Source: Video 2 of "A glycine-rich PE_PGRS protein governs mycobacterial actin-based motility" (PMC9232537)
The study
The authors look for bacterial factors involved in M. marinum cell-to-cell spread and test what one of them, the PE_PGRS family protein MirA, does in host cells, both during infection and when expressed without bacteria.

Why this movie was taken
It is live imaging of uninfected human U2OS cells transfected to express MirA. The cells stably express F-tractin-mCherry, an F-actin marker, shown in greyscale; MirA and lipid droplets are not labelled here. It is a cropped part of a longer movie, single plane, one frame every 5 s, from 330 s to 580 s on the printed clock. The sequence plays once plain, then again with coloured lines, which are the authors' tracks of objects they identify as lipid droplets. Unsure: the movie file information points to full-length MirA, but the matching figure legend says MirA lacking its PE domain; the scale bar is given as 1 µm for the movie and 3 µm for the figure.

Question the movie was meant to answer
In cells expressing MirA, how is F-actin arranged around lipid droplets, and what, if anything, happens to their position over time?

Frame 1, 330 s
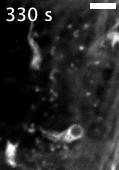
An uninfected U2OS cell is expressing MirA, so any unusual actin assembly here arises without bacteria. Normally, such a cell puts most of its F-actin into stress fibres, cortex and small endocytic patches, and its lipid droplets, neutral-lipid stores under a phospholipid monolayer, carry little actin. From other work, M. marinum moves in cytosol by recruiting host WASP-family proteins, which activate Arp2/3 to build branched actin tails that push the bacterium. The experiment asks whether MirA can give a lipid droplet the same ability.

At 330 s, F-actin already encloses a round, F-tractin-poor body, probably a lipid droplet, in a nearly complete shell. From one side of the shell extends a curved, multistranded tail, dense beside the body and thinner farther away, with one or two smaller dark-centred compartments at its base, possibly more droplets. This asymmetry resembles a comet tail, with new actin probably added at the droplet surface, but one frame cannot show motion or growth. An actin-coated endosome or macropinosome could look similar, since neither lipid nor MirA is labelled. Elsewhere, the cell holds small actin puncta, faint linear bundles that are probably stress fibres, and brighter elongated patches, some of which may be other tails.

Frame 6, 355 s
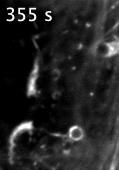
The MirA-expressing cell is now driving actin-based movement: the two bright patches at its left prove to be comet tails. One tail's blunt, slightly cupped front advances about one scale-bar length in 25 s while its older end thins. The other extends and bends into an arc, its faint rear marking the path behind. This fits actin added at the front, probably by Arp2/3 branching, with disassembly behind. The cupped ends suggest unseen droplets pushed ahead of them. Near the right stress fibres, a round F-tractin-poor body moves inward from about 340 s with dense actin behind it and little in front, the clearest case of a one-sided push.

The ringed body, by contrast, barely moves. Its tail shrinks to a thin strand and its shell becomes more even. The authors' wider view of the same cell shows that this body had just arrived, travelling until about 325 s with dense actin behind it, so the strand is the trail of an earlier run that is now disassembling. A balanced shell would push equally from all sides and give no net movement, though tethering could also hold it.

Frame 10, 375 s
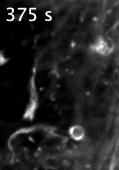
Polymerisation keeps propelling both comet tails. Each front advances roughly one and a half ringed-body diameters in 20 s, while the older actin stays nearly in place and thins. New filaments are therefore probably added at the front as older ones disassemble, rather than a preformed bundle being dragged along. The straighter tail's leading end now forks around an F-tractin-poor notch, which would fit actin gripping the rear of an unlabelled droplet.

The arc-shaped tail heads toward the ringed body, but its front blurs and dims before its middle does. Its cargo may be leaving the single focal plane, or assembly there may be weakening. The ringed body still hardly moves, and its thin strand can no longer be told apart from the arriving tail.

Near the stress fibres, actin closes a thin shell around the round body by 365 s, still thickest on the side it came from, and the body slows. By 370 s it is shifting again, away from that thick side, and by 375 s the brightening actin mass hides its dark core. A closed but lopsided shell therefore slows this body without stopping it for long.

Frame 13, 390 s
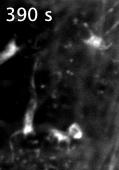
Actin polymerisation is now pushing the straight tail's cargo with enough force to deform other actin. At 380 s an F-tractin-poor, rounded gap ahead of the tail presses the older arc into a cup. By 390 s the tail front has reached the arc's path, advancing about one ringed-body diameter in 15 s, and the arc beyond is thin and interrupted. A solid, unlabelled body, probably a droplet, would explain that indentation better than a tail extending alone. A third tail advances from the left at similar speed, again brightest toward its front.

The arc's front brightens again and becomes cupped against small dark compartments, so any loss of assembly or focus was temporary. Its bright patch shifts little at first, then bends away from the ringed body, so the path ahead of it is turning.

The ringed body's shell turns angular and thickens on one side, with only slight displacement. Local assembly may be breaking its symmetry, or neighbouring actin may be squeezing it. Near the stress fibres, the actin mass compacts and shifts inward, trailing a thin strand, with a dark space just ahead of it at 380 s that is probably its cargo.

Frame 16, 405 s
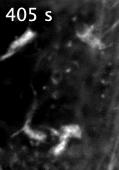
Actin assembly is now steering the cargoes as well as pushing them. The straight tail turns sharply just after crossing the older arc and then runs beneath it, while the arc's front swings away from the ringed body and back beneath its own path. Each advances roughly one to one and a half ringed-body diameters in 15 s. The older actin stays behind as a bent, thinning trail, as expected if filaments are added at the moving surface and disassembled behind it. Because the straight tail's cargo sits ahead of its bright end, it was probably already clear of the arc when it turned; patchy assembly around the droplet could turn it, though contact with neighbouring actin remains possible. The third tail continues straight at similar speed.

The ringed body's hollow core disappears as its shell becomes a dense wedge joined to the arc's actin. It may be breaking symmetry, or the droplet may have left the focal plane. Near the stress fibres, the compact mass spreads and dims into a cup around a dark space on its inward side, as in one-sided pushing.

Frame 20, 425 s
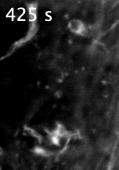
The body near the stress fibres now gives stronger evidence that actin assembled mainly behind a cargo moves it. Its cup condenses, the F-tractin-poor core reappears on the inward side, and a thin shell then closes around it, still thickest at the rear. It ends slightly farther inward, separated from actin left at the stress fibres, so a thin front coat need not stop movement.

The third tail also turns sharply, with no actin structure in its way. It turns within the F-actin-poor region, probably over the nucleus, so uneven assembly could steer it, or the nuclear surface or another unlabelled obstacle could deflect it.

The arc's front keeps advancing in a hairpin while the actin behind it thins to a strand. The ringed body's dense wedge frays, and by 415–420 s an arm of actin curls around a dark notch on its far side, probably the body slipping out of its old shell. The straight tail advances until about 415 s, then loses its front as a bright knot forms at this hub. Its cargo may have joined the hub, or new assembly may have begun there.

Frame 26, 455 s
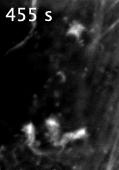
The hub of actin now resolves into two separate tails, so the bright knot at 425 s was active assembly, not a static tangle. One tail grows toward the stress fibres behind a bright, blunt front. The other barely advances, but its F-tractin signal concentrates at its far end by 455 s. The two probably push different unseen cargoes. The hairpin tail turns again, its front cupped and forked at 445–450 s as if around a droplet, while the strand it approaches has faded away within about 20 s, showing how quickly this actin turns over.

Near the stress fibres, the complete shell opens on one side around 440 s, then collapses into a dense cap beside a dark space. That space lies roughly at a right angle to the body's earlier inward path, alongside the fibres rather than toward them. The body has probably broken symmetry again along a new axis, so its inward push was not lasting. A much smaller body repeats the sequence, from faint ring to crescent, without clear displacement. Shell rupture may precede propulsion, though tilt or defocus could also open a ring.

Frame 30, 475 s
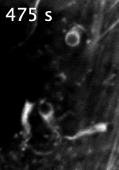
Actin assembly on one side of the cargoes keeps driving them, and two of the cargoes now become visible. At the middle tail, the bright end dims, spreads into a fork by 470 s and then holds a round F-tractin-poor body, with thick actin behind it and a thin shell in front. This is strong support for an unseen droplet at the tail's tip, although lipid remains unlabelled. The tail growing toward the stress fibres advances steadily, about 1.5 of these body diameters in 20 s, with a small dark spot ahead of its blunt front. The left tail moves similarly fast. Their shared base thins and breaks up, so continued propulsion does not depend on an intact older tail.

Near the stress fibres, the body emerges from the open side of its cap. Its shell closes into an even ring as the rear actin fades, probably restoring a balanced push. The smaller crescent condenses without travelling, so an open shell alone does not ensure movement.

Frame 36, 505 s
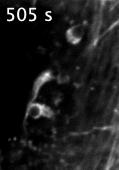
The actin shells around these bodies now look cyclic, opening, driving a push, then closing again. The middle body's thin front shell opens at 480 s and its rear actin condenses into a dense cap by 485–490 s. The body then shifts about one diameter toward the left tail's older actin, on a more sideways course than before, and a shell re-forms around it by 500–505 s. Filaments probably accumulate until stress breaks the shell at a weak point, as proposed for actin-coated beads, though defocus could hide part of a shell.

Near the stress fibres, the ring thickens on one side, opens around 500 s and becomes a crescent, with the core displaced toward the fibres. Here polarity does appear to reverse. The smaller crescent returns to a faint ring without travelling.

The left tail advances about 2.5 ring diameters behind a cupped front. The right tail's front leaves the field around 490 s, and its remaining actin thins within 15 s, consistent with rapid disassembly, while the stress fibres persist.

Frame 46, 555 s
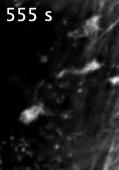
The repeated break in shell symmetry now drives longer travel. Near the stress fibres, the reversed push proves lasting: actin gathers behind the dark core by 515–520 s, opens as a cup toward the fibres, and brings the body up to them by about 530 s and among them by 555 s. The advance is roughly two shell diameters. Its trail is hollow, with bright walls, probably because actin assembles around the sides of the droplet's rear, and it fades from the far end.

The left tail moves fastest, its front covering about four such diameters in 50 s while its older strand nearly vanishes. By 555 s its front cups a small dark spot, probably its droplet. The middle body's front shell reopens by 515 s and the older strand beside it bows outward. The body then slips about half a diameter past its cap by 535 s. After that its dark core can no longer be made out, through re-enclosure, defocus, or because the F-actin-poor region ahead gives it no contrast.

A bright patch appears at the right edge by 555 s. In the authors' wider view it is the departed tail, whose droplet ran along the stress fibres just outside this field and doubled back.

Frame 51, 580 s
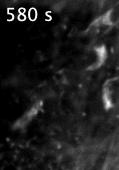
Actin polymerisation is now driving four cargoes at once, in different directions, so each is probably steered by its own actin shell rather than by a shared flow. The patch at the right edge is plainly a comet tail: its forked front cups a dark spot at 565–570 s, turns sharply and then runs along the stress fibres, covering nearly two and a half shell diameters in 25 s. This is the tail that left the field around 490 s, so one droplet has kept moving through repeated sharp turns. The left tail also bends to run beside the fibres, more slowly, while its old strand nearly vanishes. The fibres may deflect both cargoes, yet they do not stop the other body, whose dark core reappears in an actin cup among them by 575 s.

The middle body's dense mass stretches into a striated tail away from its old hub. Its front dims and splays, so assembly may be weakening or the cargo leaving focus.

Overall, the movie supports one-sided actin assembly as the motor, but MirA's role needs untransfected controls.

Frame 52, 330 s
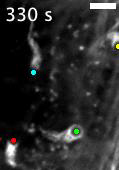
The biology has not moved on: the same sequence restarts at 330 s, so the jump from the four late tails to this arrangement is a replay, not actin reorganising.

What is new is the authors' identification of four lipid droplets. They place one inside the F-actin shell of the ringed body, one at the leading end of each of the two left-hand comet tails, and one beside the dense actin near the stress fibres, probably the body that later moves inward. On this reading, at one moment one droplet is almost enclosed while others carry actin mainly on one side, so shells and tails are probably different states of the same actin-coated cargo. That fits the cupped fronts seen earlier, but the marks are interpretations, not a lipid signal. The small dark compartments beside the ringed body are unmarked, so their identity stays open.

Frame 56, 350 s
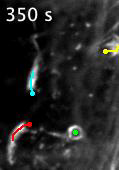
One-sided actin assembly goes with movement, and an even shell goes with staying put, now in the authors' own tracks. The droplets at the two left-hand tail tips travel about 0.8 and 0.9 scale-bar lengths in 20 s, the first at a nearly steady rate, the second curving. The curved tail lies along its droplet's recorded path while its rear end stays nearly in place, as expected if filaments are added behind the droplet and left there. The straight tail's older end thins to a kinked strand. The droplet near the stress fibres moves about half a bar inward, faster after 340 s, with its actin mainly behind it.

The enclosed droplet shifts by less than a tenth of a bar as its tail thins and its shell evens out, consistent with balanced forces, though tethering remains possible. The bar is probably 3 µm: at 1 µm the thinnest actin strands would be only about 0.1 µm wide, finer than conventional light microscopy resolves, and the wider view of this large cell would span only 16 µm. Droplet speed is then about 7–9 µm/min.

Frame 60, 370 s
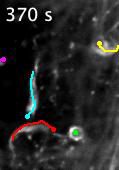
Actin assembly keeps propelling the two left-hand droplets steadily, each about one scale-bar length along the authors' tracks in 20 s. The arc's droplet keeps its speed and bends toward the ringed body after 360 s, although F-actin just behind it dims. That favours focus loss over failing assembly, if the mark is accurate. Its older actin now lies slightly inside the track, so this tail may be drifting sideways as well as disassembling.

The straight tail's droplet turns between 360 and 370 s, before its mark reaches the arc. Bright actin then sits directly behind its new heading, so redirected assembly may steer it, though near-contact could contribute.

Near the stress fibres, the tracked droplet slows inside a thin shell, then moves again by 370 s, away from a thicker actin cap, about 0.4 bar in all. The enclosed droplet stays put in its even shell. A fifth tracked droplet enters from the left at 365 s, actin trailing behind it: the third tail's cargo.

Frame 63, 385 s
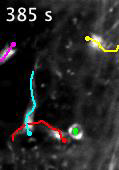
Actin assembly drives the straight tail's droplet across the arc with almost no loss of speed. Its mark sits in the cup of the indented arc at 380 s and beyond it by 385 s, about 1.25 ringed-body diameters in 15 s. This supports a droplet as the body that indented the arc, and suggests the ageing actin gave little resistance; the droplet may have broken through or passed above or below it.

The arc's droplet turns away from the ringed body after 375 s, as F-actin behind it re-forms a compact bright patch. It slows only after 380 s, so brighter actin does not mean faster travel here. Near-contact with the ringed body's shell could have turned it. That shell thickens on two roughly opposite sides while its droplet barely shifts, fitting balanced forces.

The droplet near the stress fibres advances nearly one diameter, with its mark ahead of the condensing actin and, at 380 s, in the dark space there. It has therefore left its thin shell with its dense actin behind it. The third tail's droplet runs straight at similar speed to the straight tail's.

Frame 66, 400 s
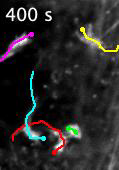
The enclosed droplet now breaks free of its balanced push, almost certainly because actin on one side of its shell outgrew the other. Actin is thickest on the side facing the stress fibres by 390 s, and the authors' mark then moves directly away from it, about half a ringed-body diameter by 400 s, leaving a dense wedge behind. This favours symmetry breaking over the focus loss I considered earlier. Neighbouring actin squeezing it is also less likely, since the push comes from its own thickened side, though the mark hides whether the front shell ruptured.

The straight tail's droplet turns nearly a right angle at 390 s, about one diameter beyond the arc. It speeds up slightly afterwards, which fits redirected assembly. The arc's droplet also hooks back, actin curving close behind.

Near the stress fibres, actin opens into a two-pronged cup as its droplet turns and then nearly stalls after 395 s, so a cup does not guarantee steady propulsion.

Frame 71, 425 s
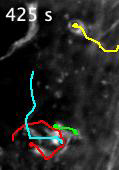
Two droplets now stall where their actin systems meet, while actin keeps turning over around them. The straight tail's droplet runs into the hub left by the other two tails, its steps falling to about a fifth of their initial length by 415 s. It then turns and creeps on as bright actin builds behind it by 425 s. That knot is therefore probably this droplet's own new assembly; crowding by the older actin could explain the stall, so crossing the thin arc earlier need not mean all ageing actin yields.

The formerly enclosed droplet also slows after 410 s, held in the curled actin arm. The wedge I saw fraying is actin it left behind, which favours disassembly over focus loss.

The arc's droplet turns sharply at 410 s and then speeds up, its old path thinning to strands. Near the stress fibres, the droplet resumes moving after 410 s, then stops at 425 s as its shell closes, fitting a rebalanced push. The third tail's droplet turns near the margin of the F-actin-poor region, probably the nucleus, and runs on toward the edge of the field. Its mark is gone by 425 s, but the wider view shows its tail still advancing beyond the crop, so it has not stalled.

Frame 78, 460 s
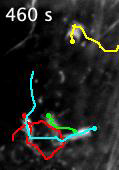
Stalled droplets restart as actin rebuilds on one side of them. The droplet stuck at the hub leaves it by 430 s and moves toward the stress fibres at a nearly constant pace, covering more than two shell diameters by 460 s and leaving a dense, straight tail. The older actin there was therefore only a temporary obstacle, if one at all.

The formerly enclosed droplet is the second hub tail's cargo. It hardly moves from 435 to 455 s while actin condenses against it, then jumps by 460 s as that actin splays behind it. This looks like stress building until release, though one step is thin evidence.

Near the stress fibres, the droplet sits in its closed shell until 435 s, then leaves through the opened side, about one shell diameter by 460 s. It turns roughly a right angle from its earlier inward path, so each rupture probably resets direction.

The arc's droplet also turns and advances unevenly along the straight tail's old path, where that tail's actin has largely disassembled.

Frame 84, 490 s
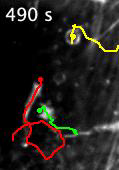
Closing shells now act as brakes, and one even seems to push its droplet back. Near the stress fibres, the droplet stops advancing by 465 s. As F-actin closes around its front, it retreats nearly half a shell diameter along its own path by 490 s, so "balanced push" was too simple. New front actin probably opposes the rear cap first, though some of the shift may be the authors' mark re-centring once the dark core shows.

The formerly enclosed droplet's jump at 460 s proves to be part of a pulse. It slows almost to rest by 475 s inside a thin front shell, then turns sideways toward the left tail as that shell opens and rear actin condenses. It restarts slowly, so this rupture gives no second burst.

The arc's droplet, with its cupped front, keeps moving and covers about 2.7 shell diameters, while the droplet heading for the stress fibres moves steadily until it leaves the field. Neighbouring droplets therefore stall and run independently, as local actin control predicts.

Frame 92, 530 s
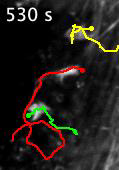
Loss of the front shell now lets the droplet near the stress fibres reverse for good. Its thin shell opens on the fibre-facing side by 505 s as actin stays thick behind, and the droplet then travels nearly 1.5 shell diameters toward the fibres by 530 s. Its backward shift at 490 s leads into this run, so it was probably real movement rather than only the authors' mark re-centring. The fastest step comes around 515 s. Travel then slows as the rear actin spreads and dims, consistent with weaker or less focused pushing.

The formerly enclosed droplet pauses at 505–510 s inside another thin front shell, then resumes slowly as the front clears and two thick actin arms remain behind. That repeats the brake-and-release pattern.

The left droplet instead keeps a nearly constant pace over about three shell diameters. It turns toward the fibres shortly before passing the small actin ring, so redirected assembly probably steers it. The ring disappears by 525 s, and the tail carries a short spur there by 530 s, perhaps the ring's remnant.

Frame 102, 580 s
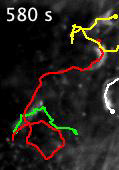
Lopsided actin assembly now propels four droplets at once. The left droplet holds a nearly constant pace over about 3.5 shell diameters, roughly a fifth slower than in the previous 40 s, turning around 545 s and 570 s and crossing the fibre-side droplet's old path while its rear actin fades. The formerly enclosed droplet barely moves until 540 s, then slips out ahead of its dense actin, so re-enclosure did not hide its core. It speeds up after 565 s although that actin thins and dims by more than a third, perhaps because stored stress is released or pushing needs only a small active zone; the stress fibres also dim somewhat, so focus loss probably contributes.

The fibre-side droplet advances about two diameters among the fibres, briefly slowing around 550 s. A droplet entering from the right hooks at steady speed; in the authors' wider view it is the straight tail's droplet, back after about 50 s outside this field. In this hook and the left droplet's, actin lies slightly outside the curve, as expected if off-centre pushing steers them, though mark placement could contribute.

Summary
In this uninfected, MirA-expressing cell, F-actin assembles on bodies the authors track as lipid droplets. New filaments are probably added at the droplet surface, perhaps through Arp2/3, while older ones stay behind and disassemble. Actin mainly on one side goes with movement; a closed shell usually goes with slowing or rest.

At 330 s one droplet sits in a nearly complete ring, having just arrived with actin behind it in the authors' wider view, while two others lead comet tails. These cover nearly one scale-bar length in 20 s, about 7–9 µm/min if the bar is 3 µm, which fits the cell's size and the width of the finest strands better than 1 µm. The ringed droplet barely moves until actin thickens on one side at about 390 s, then leaves by 400 s. The straight tail's droplet stalls at the actin hub around 415 s, restarts by 430 s, leaves the field near 490 s and, in the wider view, doubles back along the stress fibres to re-enter by about 540 s. The droplet near the stress fibres pauses inside shells around 425 and 490 s, then runs back among the fibres. By 580 s four droplets move independently.

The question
Partly answered. F-actin forms rings, cups and comet tails around or behind the tracked bodies, and these bodies change position along separate, turning paths. The plain frames at 330 s (ring and tails), 425 s (shell thickest at the rear) and 580 s (four tails) show the arrangement; the tracked frames at 400 and 580 s show the displacement, including the ringed droplet's escape.

The link between one-sided actin and movement is strong but correlative. Lipid is unlabelled here, so droplet identity rests on the authors' marks and on the dark cores; it is supported by the paper's lipid-stained movie of MirA lacking its PE domain, where similar rings and tails surround stained droplets. This movie has no untransfected cells or actin inhibitors, so it cannot show that MirA is required. In the paper's cell-free movie, MirA-coated beads wander while albumin-coated beads stay put, which supports a role for MirA. Whether this cell expresses the full-length protein remains uncertain.

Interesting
Shells repeatedly close and reopen, and droplets pause and restart, sometimes in new directions. Front actin may act as a brake until stress or uneven assembly breaks the shell. Actin-coated beads in pulsatile motion likewise slow, rebuild a nearly symmetric shell and break it again, but partly keep their direction (PMC2738636), whereas the droplet near the stress fibres turns a right angle and later reverses. I am moderately sure, since a single plane can hide part of a shell. Fast volumetric imaging with a lipid dye, and acute Arp2/3 inhibition, would test it.

Speed does not follow actin brightness: the formerly enclosed droplet speeds up after 565 s as its actin dims, and the arc's droplet slows around 385 s as its actin brightens. A small active zone, or release of stored stress, may be enough to push it. Confidence is low, with few examples and possible focus loss. Photobleaching tails while tracking labelled droplets would locate new assembly.

A smaller body cycles between faint ring and crescent (about 455–505 s) without travelling. Small or tethered cargo may break symmetry without gaining net thrust, or it may be an endosome. Confidence is low. Labelling lipid, MirA and endosomes, then comparing movement across droplet sizes, would separate these possibilities.

